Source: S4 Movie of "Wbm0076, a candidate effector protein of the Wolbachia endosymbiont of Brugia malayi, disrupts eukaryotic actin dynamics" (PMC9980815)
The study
The authors express Wbm0076, a candidate secreted effector protein of the Wolbachia bacterium that lives in the parasitic worm Brugia malayi, in budding yeast (Saccharomyces cerevisiae) as a stand-in eukaryotic cell, and test what it does to actin and endocytosis.

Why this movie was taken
It is the induced condition in a set of four; the others are an empty-vector control with and without inducer, and the wBm0076 strain without inducer. The yeast carry Sla1-GFP (green, a late endocytic coat protein), Abp1-mCherry (red, a protein of branched actin patches) and an inducible wBm0076 plasmid, and were given 1 μM β-estradiol for 5 h before imaging. Two-colour TIRF microscopy shows mainly fluorescence close to the coverslip, at the cell surface; signal moving into the cytoplasm is lost. Green and red overlap appears yellow. Single merged panel; printed clock (min:s) from 00:00 to 05:53, 354 frames, about 1 s of clock time per frame (the caption says 3 frames/s over 352 s). A scale bar is drawn; its length is not stated for the movie.

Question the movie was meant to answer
How do Sla1 and Abp1 patches behave over time at the cell surface, and relative to each other, when wBm0076 is expressed?

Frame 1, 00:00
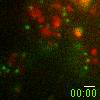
Budding yeast internalise membrane at cortical endocytic sites, each built in a set order. In wild-type yeast, Sla1 joins the clathrin coat with the actin nucleation factor Las17 and gathers for roughly half a minute. Arp2/3 then nucleates a branched actin network, Abp1 binds it for some 10 to 15 s, and the force bends the membrane inward against turgor. The coat moves in and disassembles, so in TIRF Sla1 should give way to a brief Abp1 burst before both disappear. The experiment asks whether wBm0076, after 5 h of induction, disturbs this hand-over by changing when actin assembles, how long it lasts or whether it stays coupled to the coat.

At this moment the cortex holds sites of differing composition. Small, discrete puncta are rich in Sla1 with at most weak Abp1, as expected of coats still awaiting actin. Two large bright sites and one small punctum near the right edge carry both proteins, consistent with actin assembling on a coat. Several broader Abp1 patches, some nearly merging, show little Sla1. These could be late sites that have shed their coat, crowded neighbours blurred together, or actin that is oversized or uncoupled from coats, perhaps because of wBm0076. One frame cannot separate these; patch lifetimes and order of arrival will.

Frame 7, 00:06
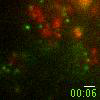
No endocytic site visibly completes its cycle in these six seconds; the same coats and actin assemblies stay in place. The large Abp1 assemblies, the bright Abp1-Sla1 site, a patch in the upper cortex and two at the right edge all dim together from about 00:03, losing a quarter to a half of their contrast. Disassembly at separate sites would not be so synchronous. The likelier cause is a small axial shift that moves actin deeper or shallower in the TIRF field, so this dimming says nothing yet about actin turnover.

The isolated Sla1 punctum left of the Abp1 cluster and the one right of the central patch hold their signal or brighten slightly over the same seconds. They probably lie at a different height from the actin assemblies, so their gain is weak evidence for Sla1 recruitment. No Sla1-to-Abp1 hand-over has appeared.

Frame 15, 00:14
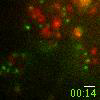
The actin assemblies outlast a normal patch, and none has been replaced. From about 00:09 the central Abp1 patch, the one below it, the upper patch, the right-edge patches and the bright Abp1-Sla1 site all regain signal together, and by 00:14 most are back near their level at 00:00. So common a recovery fits the membrane returning to its earlier height in the TIRF field rather than fresh Arp2/3 nucleation at each site.

The broad Abp1 assemblies and the bright dual site have now lasted at least 14 s. With normal 10 to 15 s lifetimes, many should have gone, so slow turnover is becoming plausible.

The isolated Sla1 puncta remain in place without a clear Abp1 burst, still within a normal coat lifetime. They show no sign yet of progressing to actin assembly.

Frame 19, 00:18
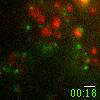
The same sites are still present, but coats at different places change in opposite senses at the same time. Below the bright Abp1-Sla1 site, diffuse Sla1 sharpens into a compact punctum over about 4 s. In the same seconds the isolated left coat and the coat right of the central actin patch weaken, in both proteins' signals, while the central and right-edge Abp1 patches strengthen. Coat assembly here and coat loss there would have to be coincidentally synchronised, so an axial shift that brings one set of sites into the TIRF field and takes another out is the better explanation.

The sharper view separates the dual site into a large Abp1-rich part and a small Sla1-rich punctum at one edge. It is therefore probably two neighbouring sites rather than a coat handing over to actin.

The broad Abp1 patches have now lasted at least 18 s, beyond the usual lifetime, which supports slow actin turnover.

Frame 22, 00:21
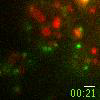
Many coats appear to lose Sla1 at once, too many and too closely timed to be individual endocytic events. The isolated left coat, the coat right of the central patch, the coat beside the Abp1 cluster, two in the left-hand row and one at the right edge fall to about a third to a half of their earlier Sla1 by 00:21. Their weak signal in the Abp1 channel falls with it. Over the same seconds the punctum below the dual site, a short band beneath the Abp1 cluster and several actin patches reach their brightest. Such reciprocal changes fit the cell surface tilting or shifting in height, so that some sites leave the TIRF field as others enter. The absence of an Abp1 burst at the dimmed coats therefore does not show aborted endocytosis.

The central Abp1 patch and its broad neighbours persist past 21 s, and the dual site still retains Sla1.

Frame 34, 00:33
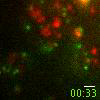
Coats that had dimmed together are returning at exactly their old positions, so they were never lost. The isolated left coat, the coat right of the central patch and those in the left-hand row regain Sla1 in step. Meanwhile the punctum below the dual site and the band beneath the Abp1 cluster lose about half of their peak signal. The opposite trends, shared across distant sites, fit the membrane moving back in height rather than Sla1 exchanging at each coat.

The large actin assemblies are stable. The central Abp1 patch, its broad neighbours, the right-edge patch and the bright Abp1-Sla1 site have all been present for about 33 s, two to three times a normal Abp1 lifetime. None disappears and reforms, so slow disassembly or continuous renewal of actin is now more likely than a series of short-lived patches. No complete Sla1-to-Abp1 sequence has appeared.

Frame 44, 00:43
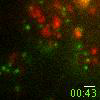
Branched actin still fails to clear, and the coats are back at their earlier strength. The isolated left coat, the coats right of the central patch and at the right edge, and the left-hand row recover to about their levels at 00:00, while the band beneath the Abp1 cluster fades to haze. These changes complete the shared swing that began after 00:16, so they report the height of the membrane rather than coat disassembly or rebuilding.

The central Abp1 patch, its broad neighbours and the right-edge patches are now at least 43 s old and keep their positions. The small punctum at the right edge still carries both Sla1 and Abp1, as it did at 00:00, without either clearing. In a normal site this overlap would last only seconds before internalisation.

The isolated left and lower right coats now exceed the usual half-minute of Sla1 without an Abp1 burst. Coats as well as actin therefore look long-lived.

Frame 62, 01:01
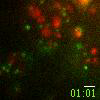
One site begins to lose its coat while keeping its actin. The small right-edge punctum has carried Sla1 and Abp1 together since 00:00. From about 00:43 its Sla1 falls, unevenly, by nearly half by 01:01, while its Abp1 drops only slightly. The Abp1 patch beside it was also there from the start and hardly changes, so no actin burst accompanies the loss. In a normal hand-over Sla1 and Abp1 vanish within seconds of each other. Here the coat seems to leave slowly from a site whose actin stays.

The isolated left and lower right coats hold their Sla1 meanwhile, so neither bleaching nor a height change explains this local loss.

The large Abp1 assemblies and the dual site have now lasted about a minute, several times a normal actin lifetime. The lower right coat has also been visible for a minute without a clear Abp1 burst, so it probably is stalled before actin assembly. Sites thus behave unequally: most do not change, and one slowly loses its coat.

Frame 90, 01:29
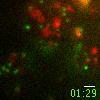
The cortex remains largely stalled: persistent branched actin and long-lived coats sit side by side, with little exchange between them. The central Abp1 patch, its broad neighbours, the right-edge patches and the dual site are now about 90 s old, roughly six times a normal Abp1 lifetime or more.

Change is slow and local. The small right-edge site keeps its reduced Sla1 while its Abp1 slips by about a fifth, so actin there is not clearing on a normal timescale. The small patch just below the central one loses about a third of its Abp1 between 00:55 and 01:29, slower than a normal patch takes to disappear entirely. One patch near the top gains Abp1, so some actin assembly or movement within existing patches is possible.

The isolated left and lower right coats keep compact Sla1 without an Abp1 burst, supporting a stall before actin assembly. Below the dual site, soft Sla1 holds a nearly constant level, so that coat is not dispersing.

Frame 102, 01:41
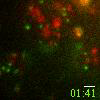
Little net change: coats and actin assemblies remain side by side without engaging. The coats right of the central Abp1 patch and beside the Abp1 cluster, both present since the start, hold their Sla1, and those in the left-hand row vary only slightly, without an Abp1 burst. Below the dual site, Sla1 softens a little rather than gathering.

At the small right-edge site, Sla1 continues to fall, to well under half of its level at 00:43, and Abp1 stays. That slow coat loss remains the only progression at any coat.

The large Abp1 assemblies are now about 100 s old. The central patch, both right-edge patches and the small one near the top end somewhat weaker. Slow actin loss, bleaching or a slight height change could each do this, and the change is too small to separate them. The dual site still carries both proteins, so coat and actin have not separated there.

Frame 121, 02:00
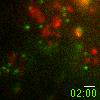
A coat has now almost gone from a site that still holds actin. At the small right-edge site, Sla1 falls to about a fifth of its level at 00:43, a loss spread over some 75 s. Abp1 there wavers but stays at roughly two thirds, about the same fractional dimming as the central patch. Without its Sla1 the site reads as a streak of Abp1 joined to the patch beside it. Coat loss here is thus not followed by actin clearance, as it would be after normal internalisation. The slow pace suggests gradual coat dissociation, though weak or very slow internalisation cannot be excluded.

The right-edge patches regain some Abp1, so their weakening at 01:41 was fluctuation.

The central patch, the dual site and the broad assemblies are now about two minutes old. The isolated left and lower right coats keep their Sla1, as do the coats beside the Abp1 cluster and the central patch, without visibly engaging the actin near them.

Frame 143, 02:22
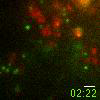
Little net change: the cortex keeps both of its stalled populations, actin that does not clear and coats that do not engage it. The right-edge site that lost its coat still holds its Abp1 some 20 s later, longer than a normal actin patch lives after its coat leaves. The central patch, broad assemblies and dual site are about 140 s old.

The isolated left coat keeps its Sla1, and the left-hand row and the coat beside the Abp1 cluster change little. The lower right coat wavers around a slightly lower level than at 01:29, again without an Abp1 burst. A brief brightening of the coat beside the right-edge actin around 02:22 is too small and short to call recruitment. These small, unsynchronised changes are within the noise of such faint spots, so the movie gives no sign of coats cycling here.

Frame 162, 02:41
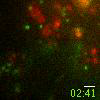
The stalled pattern persists, with slight dimming at many sites. The central Abp1 patch, the dual site, the right-edge actin and two coats in the left-hand row all lose some signal between about 02:25 and 02:41. Because both proteins at separate sites weaken together, a slow change in membrane height, perhaps with bleaching, explains this better than coat loss.

Against that trend, the coat between the isolated left coat and the Abp1 cluster keeps compact Sla1. It has been at this position since 00:00, and since about 00:43 has slowly gained roughly half as much Sla1 again. It sits close to branched actin yet gains no obvious Abp1 burst, so proximity alone does not couple the two.

At the right edge, the coat beside the actin remains, a little weaker, and the neighbouring Abp1 patches stay in place, so no hand-over is shown. The central patch and dual site are now about 160 s old.

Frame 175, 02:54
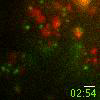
Signals recover at many sites together, and none marks a new endocytic event. In the left-hand row two coats are somewhat stronger by 02:54, and over the same seconds the central Abp1 patch, the lower right-edge Abp1 patch and the soft Sla1 below the dual site also gain. A shared gain in both proteins points to the membrane coming back into better focus, so the dimming at 02:41 and the recovery now probably report height more than Sla1 exchange.

At the right edge, the coat beside the Abp1 patches keeps a weak, nearly steady Sla1 signal and triggers no rise of its own in actin.

The central patch and dual site are now nearly three minutes old. The isolated left and lower right coats still show no Abp1 burst, and the coat beside the cluster holds its Sla1. Stalling of both actin and coats therefore remains the best description.

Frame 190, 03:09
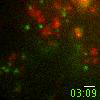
Branched actin still persists, and coats still hold Sla1 without triggering an Abp1 burst. The central patch, the right-edge Abp1 patches, the patch near the top and the soft Sla1 below the dual site all brighten to a maximum near 02:57 to 03:02 and fall back by 03:09. Because sites far apart rise and fall together, this again looks like a brief change in height, not a wave of actin assembly and disassembly.

Beneath the Abp1 cluster, a small mixed punctum brightens and dims with the rest. Over the whole first three minutes its Sla1 and Abp1 have both declined by about half, too slowly for a normal hand-over and without a burst of either.

The central patch and the dual site have now lasted more than three minutes, and at the dual site Abp1 and Sla1 still overlap. The coat between the isolated left coat and the cluster keeps its Sla1 and still gains no obvious Abp1.

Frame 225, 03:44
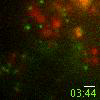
One coat is being lost slowly while its neighbours stay. In the left-hand row, the outermost coat has lost about half of its Sla1 since 01:41 and is clearly weaker by 03:44, while the next two in the row remain. No Abp1 burst accompanies the decline. A loss spread over two minutes fits gradual dissociation of a stalled coat better than internalisation; bleaching alone would not spare the isolated left coat, which keeps its Sla1.

The small Abp1 patch just below the central one has also shrunk to about a third of its level at one minute, so actin can be lost here, but over minutes rather than seconds.

The right-edge Abp1 patches and the coat beside them waver without a matching trend, so no hand-over is shown. The lower right coat varies by about a quarter and remains. The central patch and dual site are nearly four minutes old. The broad patch below the central one is dimmer and more diffuse, perhaps through slow net loss, although bleaching or focus could contribute.

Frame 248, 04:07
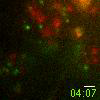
Proteins are still being exchanged at a few existing sites, but no new site appears. In the upper cortex, the Abp1 patch between the top dual-labelled site and the central patch regains signal by about 03:56 to 04:00. It has been at this position since 00:00 and had only weakened, so this is partial recovery of a long-lived patch rather than fresh nucleation on a bare membrane. The broad patch below the central one also regains a little Abp1 from 03:48. Local actin renewal could explain both, although axial movement may contribute.

One left-row coat gains about a third more Sla1 between 03:50 and 04:07 while the outermost coat in that row keeps fading. These opposite trends in neighbours suggest local recruitment and loss, rather than a change of focus. Neither is accompanied by an Abp1 burst.

The lower right and isolated left coats persist, and the coat beside the right-edge Abp1 patches wavers without a matching actin rise. No hand-over is visible.

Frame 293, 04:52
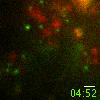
A stalled coat finally disappears without an actin burst. The outermost coat of the left-hand row, fading since about 01:41, falls by 04:52 to a small fraction of its earlier Sla1, and no Abp1 rises there. Its neighbour in the row keeps the Sla1 it gained, so this is slow loss at one site.

Just below the central Abp1 patch, a weak coat briefly brightens around 04:14 to 04:22, then returns to its usual level, and ends slightly stronger at 04:52. The adjacent actin neither bursts nor clears, so this may be transient Sla1 recruitment that does not engage actin.

The upper Abp1 patch fluctuates but remains, as it has since the start. The coat beside the Abp1 cluster has now held Sla1 for nearly five minutes, and the isolated left and lower right coats persist. The central patch and dual site are of the same age, and the latter still carries both proteins.

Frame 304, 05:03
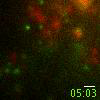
Coats and actin assemblies weaken together, so these few seconds do not report endocytosis. From about 04:57 the coats just below and right of the central Abp1 patch, beside the right-edge actin, beside the Abp1 cluster and at the lower right all lose Sla1 contrast. The central patch, the dual site and the right-edge Abp1 patches lose contrast in step, and even the isolated left coat dims. Coats leaving by internalisation would not do so at every site at once, nor take unrelated actin patches with them. The cell surface is probably moving out of the TIRF focus.

Until this blurring began, the central patch and the dual site were in place, so they have lasted about five minutes, roughly twenty normal Abp1 lifetimes or more. The dual site still carries both proteins. Nothing here shows actin disassembling or a coat being released.

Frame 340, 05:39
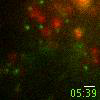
The same coats and actin patches return at their old positions, so the dimming around 05:03 was a change of focus and not loss of sites. Abp1 and Sla1 blur and weaken together across the field until about 05:15, then sharpen from 05:21. Real disassembly would not strike both proteins at every site at once. Afterwards Sla1 is again distinct beside the Abp1 cluster, right of the central patch and at the lower right coat, and faint just below the central patch. Shared swings of this kind also limit what brief dimming at a single coat can mean.

Below the dual site, soft Sla1 comes back only to about its strength before the blur, so it is refocused rather than newly assembled. The outermost left-row coat does not return, in keeping with its slow earlier loss. The small patch near the top stays dimmer than before. The central patch and dual site are now over five and a half minutes old, with Abp1 and Sla1 still overlapping at the latter.

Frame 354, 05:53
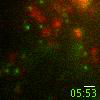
The cortex ends with branched actin that has not cleared and coats that have not engaged it. The central Abp1 patch, the adjoining broad assemblies and the dual site persist to 05:53, nearly six minutes by the clock against a usual 10 to 15 s for Abp1. The isolated left and lower right coats keep compact Sla1 without an Abp1 burst, as does the weaker coat beside the cluster. Below the dual site, soft Sla1 is essentially unchanged since 05:39.

Across the movie, most rises and falls were shared by distant sites and reflect focus. The clearest local changes were slow: Sla1 left one right-edge site while its Abp1 lingered, the outermost left-row coat faded, and one small Abp1 patch dwindled over minutes. No Sla1-to-Abp1 hand-over ended promptly with both cleared. That is consistent with wBm0076 stabilising actin and uncoupling it from coat progression, probably impairing internalisation, although renewal within lasting patches cannot be excluded. A general arrest of an unhealthy cell would look similar, and attributing the effect to wBm0076 depends on the uninduced and empty-vector controls.

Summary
Yeast endocytosis normally runs in order: a coat gathers Sla1 for about half a minute, then branched actin, marked by Abp1, assembles for 10 to 15 s, pulls the membrane inward, and both proteins clear. In this field the sequence appears stalled. The central Abp1 patch, its broad neighbours and the dual site last from 00:00 to 05:53. So do the isolated left coat, the lower right coat and the coat beside the Abp1 cluster, none with a clear Abp1 burst.

Most rapid dimming and brightening is shared by distant sites, in both proteins, around 00:03 to 00:14, 00:17 to 00:40, 02:50 to 03:09 and 04:57 to 05:24. These swings reflect focus, not turnover. The clearest lasting local changes are slow. At a small right-edge site that held both proteins from the start, Sla1 falls to about a fifth between 00:43 and 02:00 while about two thirds of the Abp1 remains. The outermost left-row coat fades between 01:41 and 04:52, and a small Abp1 patch below the central one dwindles from 00:55 to about 05:00. The effector probably stabilises actin and uncouples it from the coat; renewal of actin within lasting patches was not shown, but is not excluded.

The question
Abp1 and Sla1 patches are mostly long-lived and fixed, and the two proteins largely occupy separate sites, apart from the dual-labelled ones. The pattern of Abp1 patches correlates at 0.96 with itself one minute later, and Sla1 at 0.93. In the empty-vector movies the same measure gives 0.22 (no inducer) and 0.62 (inducer) for Abp1, and 0.50 and 0.59 for Sla1. Many control sites there show the expected order: Sla1 builds up, Abp1 bursts at the end, and both vanish together. No such event is seen here. The right-edge site lost its coat without prompt actin clearance.

The uninduced wBm0076 movie also turns over (0.55 for Abp1, 0.78 for Sla1), although its coats last longer than the empty-vector ones. The movies therefore support an effect of induction in this strain, but each shows one field, and general arrest of an unhealthy cell is not excluded. Small coats may hide weak Abp1, and blur and crowding hide arrival order. The printed clock disagrees with the stated 3 frames/s, but even that rate leaves about two minutes of persistence, and the comparison between movies, frame for frame, does not depend on it.

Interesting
1. Sla1 left the right-edge site over some 75 s (00:43 to 02:00) while Abp1 lingered for minutes. Coat dissociation may proceed without scission or actin disassembly. Confidence: moderate for the order, low for the cause. Test: image Las17, Rvs167 and cofilin at such sites, and photobleach Abp1, with latrunculin A, to separate stable from renewing actin.

2. Sla1-rich coats beside large actin assemblies stayed for nearly six minutes without an Abp1 burst. The assemblies may sequester Arp2/3 or its activators. In other work latrunculin A, which blocks actin polymerization, stalls endocytic sites, and the Abp1 SH3 domain recruits the coat-disassembly kinases Ark1 and Prk1 (PMC10011730), so coats lacking actin could also lack their release signal. Confidence: moderate that the populations differ, low on the mechanism. Test: image Las17, Arp2/3, Ark1 and cargo, and locate tagged wBm0076.

3. The dual site keeps both proteins throughout, yet when it comes into sharper focus at 00:18 to 00:26 it separates into an Abp1-rich body and an Sla1-rich punctum at its edge. It may be two sites side by side rather than one failed internalisation. Confidence: low to moderate, given the resolution. Test: super-resolution or correlative electron microscopy for an invagination, and Sla1 recovery after photobleaching.

